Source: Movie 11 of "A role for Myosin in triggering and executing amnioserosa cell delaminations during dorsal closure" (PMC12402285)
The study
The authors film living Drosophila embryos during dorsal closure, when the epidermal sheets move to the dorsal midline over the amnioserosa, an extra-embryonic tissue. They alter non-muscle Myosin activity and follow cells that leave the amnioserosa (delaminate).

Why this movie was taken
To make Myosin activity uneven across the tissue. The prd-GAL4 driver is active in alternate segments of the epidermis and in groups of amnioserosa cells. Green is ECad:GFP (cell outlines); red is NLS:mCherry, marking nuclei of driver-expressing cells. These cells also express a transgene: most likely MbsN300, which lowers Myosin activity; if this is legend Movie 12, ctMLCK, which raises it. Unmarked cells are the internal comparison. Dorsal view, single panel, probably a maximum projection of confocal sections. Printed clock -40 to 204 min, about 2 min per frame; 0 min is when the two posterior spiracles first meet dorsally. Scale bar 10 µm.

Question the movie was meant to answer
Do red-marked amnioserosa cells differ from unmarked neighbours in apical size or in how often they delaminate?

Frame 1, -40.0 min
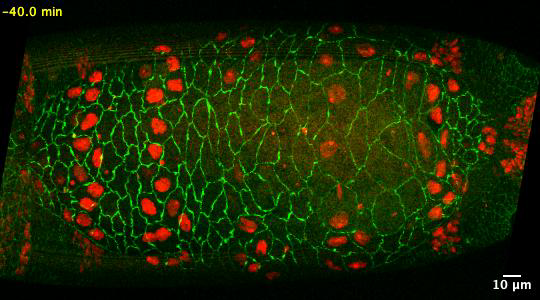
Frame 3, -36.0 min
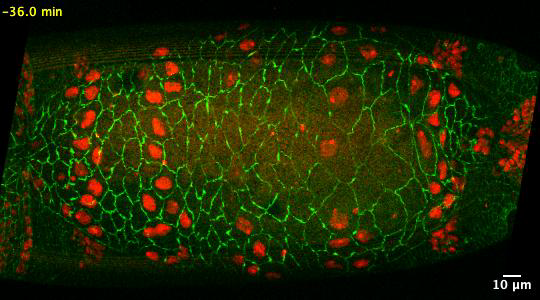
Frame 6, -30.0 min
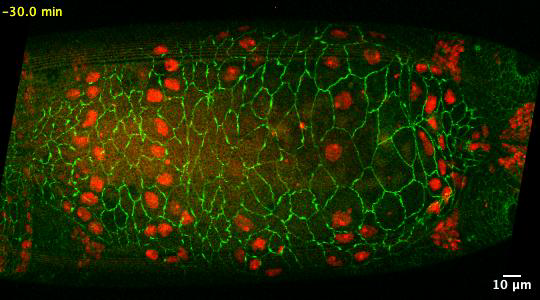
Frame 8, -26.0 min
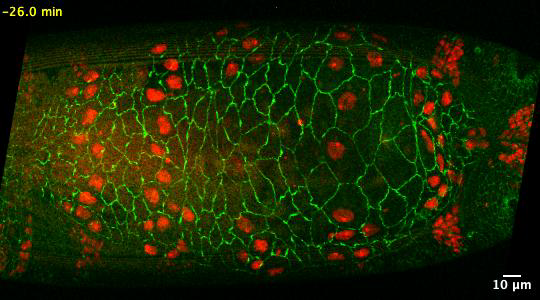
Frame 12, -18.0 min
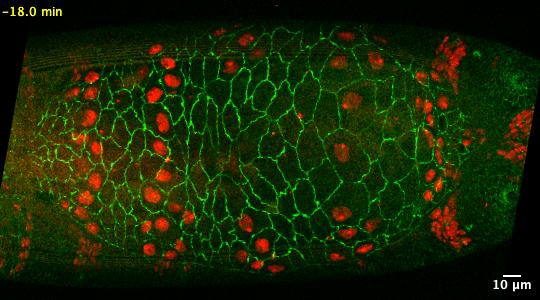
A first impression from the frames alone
The marked cell that later leaves carries a separate mCherry body and a small apex long before exit. Seen: from -40 to about 42 min a compact mCherry body stays at the posterior edge of this cell, beside an ECad border, while the cell drifts and changes shape. The apex is small compared with most of its band. From about 22 min its nucleus shrinks, and by 50-60 min it fragments and fades. Inference: the body could be a micronucleus, an early nuclear fragment or an engulfed corpse, and the cell may have been committed or damaged an hour before exit. That would explain why one low-Myosin cell leaves while its marked neighbours stay broad. This is a single case, so the link could be chance.

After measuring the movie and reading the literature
A nuclear-marker speck beside a cell that leaves
In one fly embryo a small speck of nuclear marker sits beside one cell for over an hour before that cell leaves the sheet, but the speck is not always inside the cell and another long-lived speck sits in an unmarked cell, so it cannot be read as an early sign of exit.

The tests that would decide this, a z-stack, a DNA marker, a caspase reporter and exit rates with and without bodies, cannot be run on this projected movie. What follows concerns one body and one cell.

A small marked amnioserosa cell near the midline of the second anterior band does have a separate mCherry body beside it. The body is about 2.7 µm across, tracks from -40 to 44 min and is gone by 50 min. It drifts with the tissue and differs from a fixed screen spot. The sighting is sound.

The reader's link to early damage is weaker. The apex is the smallest of 7 cells in that stretch, but average for the whole sheet, with no trend through frame 22. It starts to close only at about 2-6 min and is shut by 34-40 min. The nucleus loses more area than two neighbours from about 4-16 min, though haze shrinks all three and the area partly recovers. This looks like an ordinary delamination of about 35 min; the paper gives up to 30 min from caspase signal to fragmentation.

Ownership is doubtful. The body lies outside the cell's outline in 3 of 3 early frames tested, by as little as 1-2 px, inside in 9 of 9 from frame 13 to 22, and outside the region holding the nucleus in 4 of 4 after closure. By then the nucleus is under the upper marked neighbour and the body is across a junction. A projection cannot settle depth.

One other long-lived body in this embryo, near (100,136), sits in a cell with no marked nucleus in 13 of 13 frames tested. So a body does not need a marked host. Against this, that body is dimmer, and two others nearby were soon lost. Specks in control and ctMLCK embryos are dimmer or partly yellow and may differ in kind. I found no surviving marked cell with a clear detached body, and of four neighbouring marked cells followed by eye the one with the body is the one that left. That fits the reader's idea, but would happen one time in four by chance.

I infer debris from an earlier marked cell as most likely (about 50%), a harmless micronucleus or bleb next (28%), and an early mark of exit as unlikely (10%). No donor is seen.

The body is visible without comment in Fig. 4B, which is this embryo and confirms MbsN300. The parts of the text and supplement read do not mention it, and four searches found no match.

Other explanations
1. A micronucleus or nuclear bleb of this cell, unrelated to exit, about 28%. For: inside at frames 13-22, brightness equals the nucleus, shared y drift. Against: outside early and late; x does not follow; it parts from the nucleus during ingression.
2. An early sign of damage or commitment in this cell, about 10%. For: the cell leaves and has the smallest apex of 7. Against: apex without trend for over 40 min and average for the sheet; constriction takes about 35 min, close to the source's account, where GC3Ai signal starts with apical constriction and runs to fragmentation in up to 30 min; n = 1.
3. Corpse in a macrophage beneath the sheet, about 8%. Against: it drifts with the tissue for 80 min. No macrophage marker.
4. Imaging artefact, about 4%. Against: high contrast for 43 frames and tissue-linked movement, unlike the fixed spot.

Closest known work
Nearest opened paper: PMC12402285 (opened in part). Same embryo; same exit by apical constriction then fragmentation, up to 30 min. What is left as new is only one uncommented body present from 62 min or more before constriction starts in one cell. Not opened, abstracts only: PMC7502055 and PMC9968706 (micronuclei in HeLa cells mostly persist; no epithelial exit); PMC4922577, PMC5712531 and PMC5742343 (uptake of dying cells by epithelial or other non-professional cells); PMC7612538 (macrophages clear corpses in fly embryos); PMC9233712 (caspase-dependent extrusion in pupal notum). Four searches showed no paper on satellite bodies predicting amnioserosa exit; that is a short search, not proof of absence.

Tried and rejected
An automated count of small red bodies was not used as a rate: it also picks up epidermal nuclei and bright spots in nuclei. Watershed areas in hazy frames 24-40 were not used; closure was timed by eye. Automated nucleus tracking failed after frame 26, so positions were guided by hand. The body at (100,136) was first thought to lie in a surviving marked cell, which would have been a direct counterexample; outlines put it in an unmarked one. So no surviving marked cell with a clear detached body was found. The spot at (273,133) was rejected as a fixed screen artefact.

